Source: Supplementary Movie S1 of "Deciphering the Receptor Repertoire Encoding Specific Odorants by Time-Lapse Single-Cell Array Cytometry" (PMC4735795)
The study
The authors trap single cells, freshly dissociated from the olfactory epithelium of 3- to 5-week-old female C57BL/6J mice, in an array of 10-µm microchambers. A robot images their calcium during perfusion and can pick out chosen cells to find which odorant receptor gene each one expresses.

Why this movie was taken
It is part of testing the imaging system, using high-potassium solution (100 mM KCl) instead of an odorant. Cells are loaded with the calcium dye Fluo4-AM (shown in grey, brighter when intracellular calcium rises). Each small panel is one microchamber with its cell ID (such as JE 06-15). The caption says 8 olfactory sensory neurons, but the frames show 10 panels; the grey block at lower right holds only the clock. The clock runs from 00:00:00 to 00:04:00, probably hours:minutes:seconds. The paper gives one image per 10 s. When the solution was switched is not stated. No scale bar; wells are 10 µm wide.

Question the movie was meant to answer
Does the calcium signal of each single cell change during the recording, and if so when, how much and for how long?

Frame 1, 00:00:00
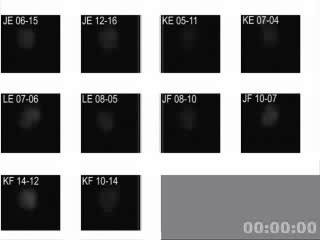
Each microchamber holds a cell freshly dissociated from the mouse olfactory epithelium, presumably an olfactory sensory neuron, cut off from its neighbours and its axonal target. In the intact nose, an odorant binds the one receptor type that a mature neuron typically expresses. Golf and adenylyl cyclase III then raise cAMP, which opens cyclic-nucleotide-gated channels in the cilia. Calcium enters and opens chloride channels, and the resulting depolarisation recruits voltage-gated calcium channels and spikes.

High potassium bypasses the receptor. With 100 mM outside, the potassium equilibrium potential should rise to roughly -10 mV, so any cell with working voltage-gated calcium channels should take up calcium whichever receptor it expresses. The test is therefore of excitability and calcium handling; pumps and exchangers would later have to clear the load.

At time zero the cells look to be at rest: Fluo-4 glows only faintly in all ten, as expected if they still hold cytosolic calcium low. KF 14-12, JF 10-07 and LE 07-06 are somewhat brighter, while KE 05-11 and KF 10-14 barely show. Because Fluo-4 is a single-wavelength dye, these differences may reflect dye loading or cell thickness as much as resting calcium, so each cell must be judged against its own baseline.

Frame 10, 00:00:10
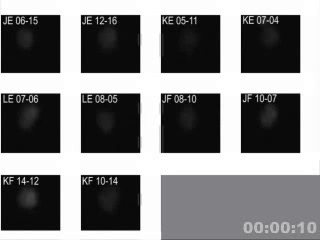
All ten cells hold their resting calcium over these 10 seconds: Fluo-4 stays faint in each, and the dim and bright cells keep their order, with KF 14-12 and JF 10-07 still among the brightest and KE 05-11 barely visible. The small differences in outline in LE 07-06 and JF 10-07 come without a clear gain in signal, so I would not read them as calcium events.

A steady low signal fits cells whose voltage-gated calcium channels are mostly closed, with the small calcium leak probably balanced by membrane pumps, exchangers and uptake into the ER. Voltage-gated channels open within milliseconds of depolarisation, so excitable cells should brighten by the next image or two once enough potassium reaches them. The simplest guess is that it has not yet arrived. Ten unresponsive cells would look the same so far, and only a later rise can separate the two.

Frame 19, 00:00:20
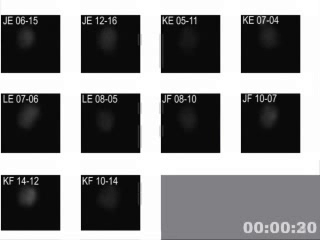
The cells hold resting calcium through 20 seconds, but as the clock turns to 30 most of them gain a little Fluo-4 together, before any high-K label is shown. Their summed signal, level to within about 1% over the first three images, rises by roughly 15%. KE 07-04 gains most, nearly half, and JE 06-15 and LE 07-06 about a fifth; LE 08-05 and KF 10-14 hardly change.

Spontaneous firing, which isolated olfactory neurons can show, should not brighten separate cells at once. A first trace of potassium in the bath could, by depolarising them just enough to open a few calcium channels, though a small focus shift could also contribute. A brighter lamp should have lifted LE 08-05 and KF 10-14 too. The step is small enough for chance to remain possible in any one cell.

KF 14-12, LE 07-06 and JF 10-07 remain the brightest, so their extra signal is probably a stable property such as dye loading, thickness or a higher resting calcium. No cell shows the steady climb expected of a badly leaky membrane, although the record is short for judging health.

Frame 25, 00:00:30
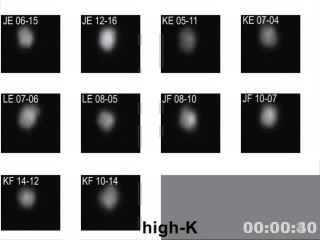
All ten cells are now loaded with calcium: Fluo-4, still close to resting level when the high-K label appears, jumps in every cell within one imaging step, as the clock turns from 30 to 40 seconds. Each cell reaches roughly two to eight times its own starting signal. This supports the earlier guess that little or no potassium had arrived, and rules out ten unresponsive cells. Depolarisation probably opened voltage-gated calcium channels, perhaps with added release from the ER; in other work all isolated mouse olfactory neurons tested responded to high potassium [PMC4204526]. Because the cells sit in separate wells, their shared timing points to the bath rather than cell-to-cell signalling, and the very unequal gains argue against a lamp change.

JE 12-16 goes from middling to brightest, and JF 08-10 shows the largest relative rise, about eightfold, whereas KF 14-12, brightest at rest, little more than doubles. Dye loading alone should scale rest and response together, so the cells probably also differ in resting calcium, channel density or buffering. The response shows excitability, not which receptor each expresses.

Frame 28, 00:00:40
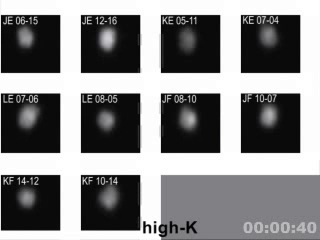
All ten cells still carry the raised calcium load that followed high potassium, with no visible change in Fluo-4 in any of them. This is not yet evidence of a plateau: the clock was already turning to 40 seconds in the last view, so this is almost certainly the same 10-second sample held on screen. The response is therefore best dated to between the 30- and 40-second images, and its true onset and rise time within that gap remain unresolved.

JE 12-16 remains the brightest and KE 05-11 the dimmest, but whether any cell has peaked cannot be told from one sample. The next image should begin to show the balance. Continued entry through voltage-gated calcium channels that have not inactivated would hold or raise the signal, whereas channel inactivation together with pumps, exchangers and mitochondrial uptake would let it fall even while potassium stays high.

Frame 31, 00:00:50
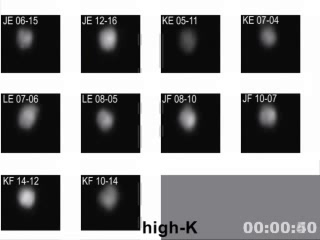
The cells now part ways while the high-K label stays on: calcium entry still outpaces removal in KF 14-12, but removal has begun to win in others. KF 14-12 brightens by about 60% to become one of the two brightest cells, and JF 08-10 and LE 08-05 edge up by about a tenth. KE 05-11 loses about a fifth and KE 07-04 somewhat less; JE 06-15 slips by about a tenth, close to flicker, and JE 12-16, LE 07-06, JF 10-07 and KF 10-14 roughly hold.

KF 14-12 therefore looked weak at first partly because it was late. It still has the smallest gain relative to its bright resting signal, under fourfold, although its absolute gain is now among the larger ones. Potassium may have reached its well more slowly, or it may have slower or higher-threshold calcium channels, or added calcium release from the ER; this movie cannot separate these.

A fall under continued depolarisation, as in KE 05-11, probably reflects channel inactivation plus pumping, exchange and mitochondrial uptake. Dye bleaching alone would not explain opposite changes between cells. The cells thus share an approximate onset, but not a time to peak.

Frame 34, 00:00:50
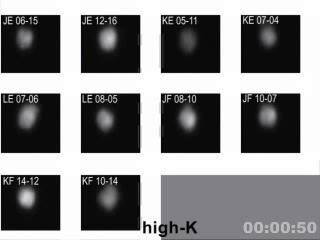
All ten cells keep the calcium load they had at 50 seconds, with Fluo-4 unchanged in every well. The clock was already turning to 50 in the last view, so this is almost certainly the same sample held on screen and says nothing about a plateau. KF 14-12 and JE 12-16 are still the brightest cells and KE 05-11 the dimmest.

The two clearest changes so far, the rise in KF 14-12 and the fall in KE 05-11, each rest on one pair of samples. The 60-second image can test both. If calcium channels in KF 14-12 are still open and entry exceeds clearance, it should brighten further. If they are inactivating while pumps, exchangers and mitochondria keep working, it should start to fall as KE 05-11 did, even with potassium still high.

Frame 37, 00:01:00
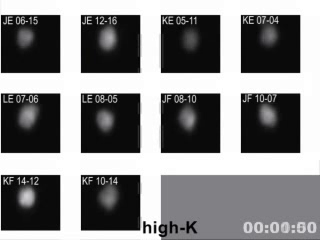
Calcium removal now outpaces entry in most if not all of the cells while the high-K label stays on: Fluo-4 is lower than at 50 seconds in all ten. JF 08-10 loses nearly a quarter, JE 06-15 and JE 12-16 about a sixth, KE 05-11, KE 07-04 and KF 10-14 about a tenth. KF 14-12 stops climbing and slips slightly, so among the images taken its late peak is at 50 seconds. LE 07-06, LE 08-05 and JF 10-07 change least.

KE 05-11, the first to fall, falls again, and cells that were level or still rising now join it. Channel inactivation probably reduces entry while clearance continues, though the label may not mark exactly how much potassium bathes each cell. The sodium-dependent exchangers should be weakened here, because depolarisation opposes their charge movement and high external potassium opposes NCKX4, which helps mouse olfactory neurons end their odour response [PMC8092659]. Calcium ATPases and mitochondria may therefore do more of the work. Bleaching or a shift in focus could add to the dimming, but the unequal falls argue against a uniform loss of signal.

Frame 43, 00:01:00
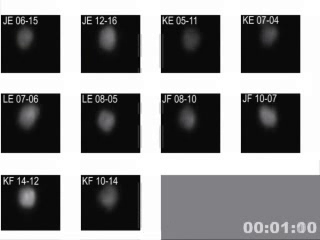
The cells are now clearing calcium together: the high-K label goes off while the 60-second image is still shown, and the next image brings a clear fall in Fluo-4 in every cell. JF 08-10 loses nearly two fifths and KE 07-04 a third, JE 12-16 and KF 10-14 about a quarter, and JE 06-15, KE 05-11, LE 07-06, LE 08-05 and JF 10-07 about a fifth. KF 14-12, the late riser, loses least and is now the brightest, which supports its peak near 50 seconds.

Washing out potassium should repolarise the membranes and close the calcium channels still open, while sodium-dependent exchangers regain their driving force alongside ATPases and mitochondria. In the dendritic knobs of mouse olfactory neurons, blocking the sodium-calcium exchanger slows calcium removal nearly fourfold [PMC2621343], so its recovery could matter here. However, the cells were already falling under the label, so washout probably speeds a decline begun by channel inactivation, and the actual solution change in each well is unknown. Whether each cell returns to its own baseline remains to be seen.

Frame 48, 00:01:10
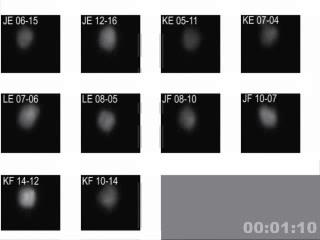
All ten cells show the same calcium load as when the clock turned to 70 seconds: Fluo-4 is unchanged in every well, so this is the same sample held on screen and not a pause in clearance. KF 14-12 remains the brightest.

Recovery is far from complete. Every cell is still roughly three to five times its starting signal: KF 10-14 and KE 05-11, barely visible at rest, show clearly, and JE 12-16 is still among the brighter cells. Potassium may linger in the wells after the bath switches, keeping some calcium channels open. Mitochondria could also be releasing calcium they took up during the load, which would slow the fall even after repolarisation. The movie cannot separate these, but calcium returning to each cell's baseline would argue against lasting membrane damage.

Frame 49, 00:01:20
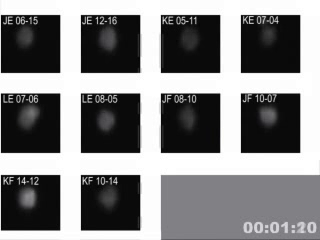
All ten cells go on clearing calcium, with a second large step as the clock turns to 80 seconds. Fluo-4 falls by nearly two fifths in KE 07-04 and JF 08-10, by 25-30% in JE 12-16, KF 10-14, JE 06-15 and LE 08-05, and by about a fifth in JF 10-07, LE 07-06, KE 05-11 and KF 14-12, which stays brightest.

The cells are also drifting back toward their resting order: KF 14-12, LE 07-06 and JF 10-07 lead again, while JE 12-16, brightest just after onset, has lost its lead. Uniform bleaching would not reorder them, so this favours real calcium removal. With potassium presumably washing out, the membranes probably repolarise, entry stops, and pumps and exchangers work through the remaining load. Recovery over tens of seconds is not unusual: in the dendritic knobs of mouse olfactory neurons, calcium after a one-second potassium pulse decays with a time constant of about 20 seconds [PMC2621343]. Lingering potassium, mitochondrial release or limited transport capacity could all slow it here.

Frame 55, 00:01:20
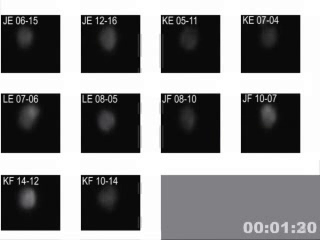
The cells are still lowering their calcium, but with a smaller and unequal step as the clock turns from 80 to 90 seconds. Fluo-4 falls by about a fifth in JF 08-10 and KF 10-14, by 15-18% in JE 12-16, LE 07-06, KF 14-12 and LE 08-05, and a little less in KE 05-11 and JF 10-07. JE 06-15 loses under a tenth, and KE 07-04, which fell most in the last step, hardly changes. KF 14-12 remains brightest, as expected from its higher resting signal and late peak.

No cell is back at rest: most are near twice their own starting signal, and LE 08-05 about three times. The shrinking steps fit pumps and exchangers slowing as free calcium falls. The continuing decline in every cell weakens the case for lasting membrane damage, though recovery is not yet complete.

LE 07-06 dims over most of its body but less at one end. This could reflect slower local clearance or a thicker region, but JF 10-07 also changes outline here, so a small movement or focus shift is equally plausible.

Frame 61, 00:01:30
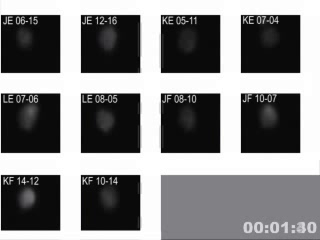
The cells are still working off the calcium they took up, about half a minute after the high-K label ended. Fluo-4 holds while the clock reads 90 seconds, then steps down as the clock turns to 100. JE 06-15 dims by a third and JF 10-07 and KE 07-04 by about a fifth; LE 07-06, LE 08-05, JF 08-10 and KF 14-12 lose about a sixth. KE 05-11 and JE 12-16 slip by about a tenth, and KF 10-14 nearly holds.

JE 06-15 and KE 07-04 lost little in the last step but fall now, so that pause was probably sample-to-sample variation rather than weak pumping. They are also the two closest to rest, while KE 05-11 and LE 08-05 still show more than twice their starting signal. The cells thus differ in how fast they clear, whatever their share of channels, buffer, pumps and exchangers.

The brighter end of LE 07-06 now fades too, which weakens my suggestion of slower local clearance. Outlines shift in several wells, so movement or focus may contribute, and bleaching could too; a fall below the starting signal would point to these rather than calcium.

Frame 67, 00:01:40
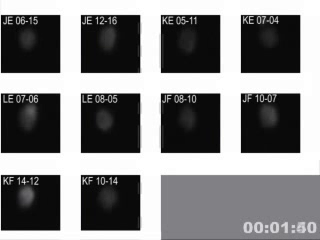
The cells are still clearing calcium, but the steps are becoming small. Fluo-4 holds while the clock reads 100 seconds and slips as it turns to 110. LE 08-05 and JE 12-16 dim by nearly a fifth and KF 10-14 by somewhat less, KF 14-12 and KE 05-11 by about a tenth, while KE 07-04, LE 07-06, JF 08-10 and JF 10-07 change hardly beyond flicker and JE 06-15 does not fall. This is what a recovery nearing its end should look like in most cells: as free calcium falls, pumps and exchangers run more slowly, and leak increasingly offsets them. LE 08-05 and KE 05-11, still about twice their starting signal, have furthest to go.

LE 07-06 keeps one brighter end while the rest of its body fades. That end could be clearing calcium more slowly, or simply be thicker or hold more dye. Several cells, including JF 10-07 and LE 08-05, also change outline in this step, so movement or focus could account for part of these small differences.

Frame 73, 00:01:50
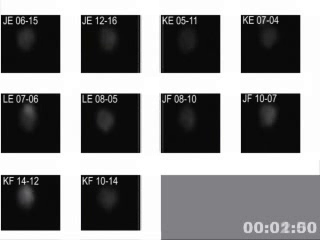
The cells are nearing the end of calcium clearance, and what remains differs from cell to cell. Fluo-4 holds while the clock reads 110 seconds and changes only as it turns to 120. JE 12-16 dims most clearly, by about a fifth; KE 05-11 and LE 07-06 lose about a seventh and KF 14-12 and JF 10-07 up to a tenth, while LE 08-05, KE 07-04, JE 06-15 and JF 08-10 stay within flicker.

JE 12-16 took the largest absolute load yet is now within about a quarter of its resting signal, so its pumps and exchangers probably remain effective. LE 08-05, by contrast, stays at about twice its starting signal without a visible change of shape, so it may clear more slowly or still admit some calcium. Most of the others, including the late riser KF 14-12, are about half above rest or less.

The bright end of LE 07-06 persists but shifts within the cell's outline as the body narrows. That favours tilting or movement of a thick or dye-rich region over slow local clearance. Small shifts in other cells mean focus could also contribute to the dimming.

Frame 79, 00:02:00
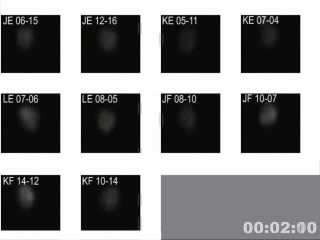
The cells' calcium now changes little from one image to the next, about a minute after the high-K label ended. Fluo-4 holds while the clock reads 120 seconds and shifts only slightly as it turns to 130: KE 07-04 and KF 14-12 dim by about a seventh, while JE 12-16, KE 05-11, JF 08-10 and KF 10-14 stay within flicker. JE 12-16 barely changes after its clear fall in the last step, which fits pumps and exchangers having little excess left to remove and coming into balance with the leak. LE 08-05 also changes little but is still about twice its starting signal, so it is levelling well above rest or recovering very slowly.

Position changes more than calcium here. LE 07-06 loses its concentrated bright end as the body tilts, JF 10-07 becomes more compact without clearly dimming, and KF 10-14 shifts sideways. This strengthens the case that the bright end was a thick or dye-rich region seen at an angle. Perfusion probably jostles these loosely held cells. Small differences between samples therefore cannot be read as calcium. KF 14-12, still among the brightest, is only about a quarter above its own bright resting signal.

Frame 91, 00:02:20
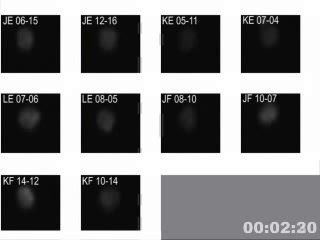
The cells are still losing a little signal in a slow tail, together about 2-3% per image. KF 10-14 and LE 07-06 dim over the first of two sampling steps, and KE 05-11 and JF 10-07 slip as the clock turns toward 150 seconds. KE 07-04 and JE 12-16 hold within flicker, JE 06-15 creeps up slightly, and KF 14-12 fades slightly but remains among the brightest.

KE 05-11 is again barely visible, as it was before high potassium, so its calcium has probably returned close to rest. LE 08-05 lags, still nearly twice its starting signal. This slow tail fits pumps and exchangers removing the last of the load, perhaps while mitochondria release some back. Bleaching or a focus shift would also produce small losses, and these are now as large as the calcium changes being judged.

LE 07-06 goes from elongated to rounder, and JF 10-07 lengthens and then rounds up again. That reversal favours turning within the well over swelling.

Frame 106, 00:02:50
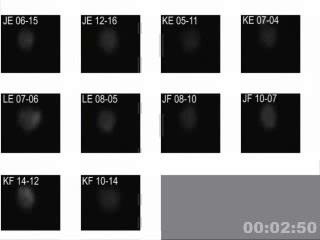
Most cells now sit close to a low, slowly falling calcium level, with no shared second wave of entry about a minute and a half after the high-K label ended. Fluo-4 stays within flicker in JE 12-16, LE 08-05 and JF 08-10, and KF 14-12 fades a little to about a tenth above its starting signal. Channels that had stayed open, or a membrane made leaky by the load, should have kept calcium high, so the cells probably still hold their resting potential and pump calcium effectively; LE 08-05, still more than half above its start, is the slowest.

JE 06-15 had crept up since 130 seconds to about half above its resting signal, and now loses a quarter as the clock turns from 160 to 170. A small calcium rise of its own, perhaps from spontaneous firing, is possible, but so is movement.

JF 10-07 also dims, and it lengthens as it does so. A cell seen end-on puts more dye in the light path, so turning could explain some of this loss as well as calcium removal. LE 07-06 regains a brighter end after its signal had evened out. Slow local clearance would not make it return; tilting is likelier, though a small local calcium rise cannot be excluded.

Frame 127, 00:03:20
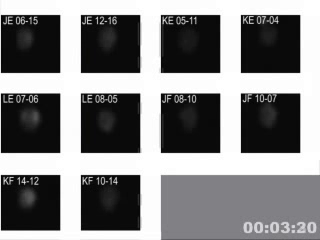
Nearly all the cells stay at low calcium for another half minute, with no shared rise that would signal renewed entry. JE 12-16 and JF 08-10 hold within flicker and LE 08-05 goes on falling slowly, while KE 07-04 fades by about a fifth, which could be the last of the clearance, bleaching or focus. Leak and pumping are probably close to balance.

KF 14-12 behaves differently. It had returned to its own resting signal by about 180-190 seconds, then gains nearly a fifth by 200 and keeps most of it, becoming rounder with a brighter core. Turning can brighten the core, but it should redistribute light rather than add to the cell's total, so a small calcium rise is possible; a focus change could also contribute.

LE 07-06 gives the clearest evidence on its bright region: one side is bright through 180 seconds, the opposite side at 190, neither clearly at 200, and the first side again as the clock turns to 210. Calcium and mobile dye should spread across so small a cell within about a second, so a lasting cytosolic hotspot was always unlikely. Turning of a cell with a thick region, or with dye trapped in organelles, fits better, though brief local calcium rises cannot be excluded.

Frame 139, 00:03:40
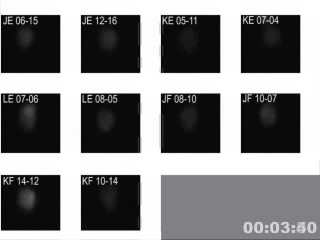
Most cells remain at low calcium, nearly three minutes after the high-K label ended, with no shared rise to suggest renewed entry. Fluo-4 stays within flicker in JE 12-16, KE 05-11 and JF 08-10, and LE 08-05 continues its slow decline. KF 10-14 and JE 06-15 look slightly fainter as the clock turns to 230 seconds, but movement, focus or bleaching could explain so small a loss. KF 14-12, LE 07-06 and JF 10-07 are again the brightest and KE 05-11 and KF 10-14 among the faintest, much as at rest. That fits membranes holding calcium channels mostly shut while pumping balances leak.

KF 14-12 is the exception: it gains again and now stands more than a third above the resting signal it had regained by 180 seconds. Its outline changes too, so movement and focus could contribute, but the total signal of the cell is climbing rather than only shifting within it. A slow calcium rise confined to this cell, from a leak, spontaneous activity or weaker clearance, is possible.

LE 07-06 is round with one bright side at 210 seconds, more even at 220, then elongated and bright at one end, which again suits a cell turning in its well. JF 10-07 also redistributes its signal as its outline changes.

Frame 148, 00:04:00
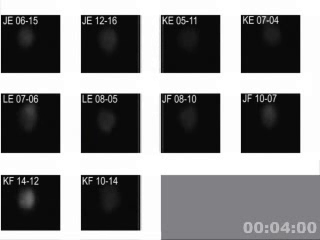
Nine cells end the recording at low calcium, three minutes after the high-K label ended, with no shared return of entry. KF 14-12 brightens again to about one and a half times its resting signal, a 50% climb since 180 seconds. It has come back to about the place in its well that it held at rest, so position alone does not explain the excess; a calcium rise of its own is possible, though turning or focus could still contribute. LE 07-06 fades slightly at its bright end and JF 10-07 lengthens.

Across the movie, all ten cells responded: calcium jumped between the 30- and 40-second images to peaks of about four to nine times the starting signal, at 40 seconds in seven cells and at 50 in KF 14-12, JF 08-10 and LE 08-05. Half of each rise was gone by about 70-80 seconds and nine tenths by 100-160, except in LE 08-05, which took until about 220 and ends more than a third above its start. That points to working voltage-gated calcium entry and clearance, and fits neurons. It does not prove that they are mature or show which receptor each expresses, because high potassium bypasses odorant transduction. Movement and possible bleaching leave exact return to baseline unproven.

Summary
Isolated mouse olfactory cells, presumably sensory neurons, held low resting calcium for 20 seconds, with faint Fluo-4. At 30 seconds most gained slightly together, about 15% in all, perhaps from a first trace of potassium. High potassium then probably depolarised them directly, bypassing odorant receptors, and opened voltage-gated calcium channels. Calcium jumped in all ten cells between the 30- and 40-second images. Separate wells and shared timing point to the bath as the trigger. JE 12-16 rose from middling to brightest, whereas KF 14-12 kept climbing to a peak near 50 seconds.

By 60 seconds all ten cells had dimmed from the previous image under the high-K label, probably because channels inactivated while pumps and mitochondria removed calcium. The label, shown for about 30 seconds, went off before the 70-second image, and the fall quickened; repolarisation and recovering sodium-dependent exchange probably helped. Most of the load was gone by about 120 seconds, and a slow tail followed, longest in LE 08-05. No second shared rise appeared before 240 seconds, but KF 14-12 brightened alone by half after 180. Turning and shifting of cells in their wells caused much of the other late change.

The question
The movie answers it largely. Whether and when are clear: all ten cells rose sharply between the 30- and 40-second images. Relative to their own start they peaked at about 3.7-fold (KF 14-12) to 8.6-fold (JF 08-10), at 40 seconds in seven cells and 50 in three. Half of the rise was gone by about 70-80 seconds, giving responses roughly 30-50 seconds wide at half height. Nine tenths was gone by 100-160 seconds, except in LE 08-05 (about 220).

Fluo-4 without calibration gives no concentrations, display scaling may distort the ratios, and ten-second sampling may miss true peaks. At 240 seconds most cells are near their starting signal, but KF 14-12 and LE 08-05 are not. The ten cells are probably chosen responders: in the companion recording of a whole subarea (Movie S2), only about one in six detectable objects brightened clearly, so this movie does not give the responding fraction. Most other objects there stayed steady, which argues against a lamp artefact.

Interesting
First, all ten cells were losing signal before the high-K label ended. Channel inactivation with continuing clearance is my favoured explanation, with moderate confidence, because local potassium is unknown and in Movie S2 the label appears tens of seconds before the response. Longer high-K steps with a tracer dye, plus voltage-clamp recording, would test it.

Second, KF 14-12 peaked late, recovered to its resting signal by about 180 seconds and then climbed to one and a half times that level. The late peak could be delayed potassium access or extra ER release; the second climb could be spontaneous activity, a leak or a change of focus. I am fairly sure both happened to the signal, but not that the second is calcium, since the cell changed shape. Repeating the pulse with tracer dye, ER-store depletion and a volume-marking second dye would separate these.

Third, cells differed in gain and in clearance. JF 08-10, among the dimmest at rest, had the largest relative rise and one of the fastest recoveries, while LE 08-05 rose about sixfold and recovered slowest. Decay time constants from 60 seconds were about 15-32 seconds, bracketing the 20 seconds reported for mouse olfactory knobs after a brief potassium pulse [PMC2621343]. Cells may differ in channel density, buffering, exchange or maturity, or be different cell types; the difference is clear, its cause a guess. Ratiometric calcium imaging, then picking cells to measure OMP, GAP43, exchanger and calcium-channel transcripts, would test it.

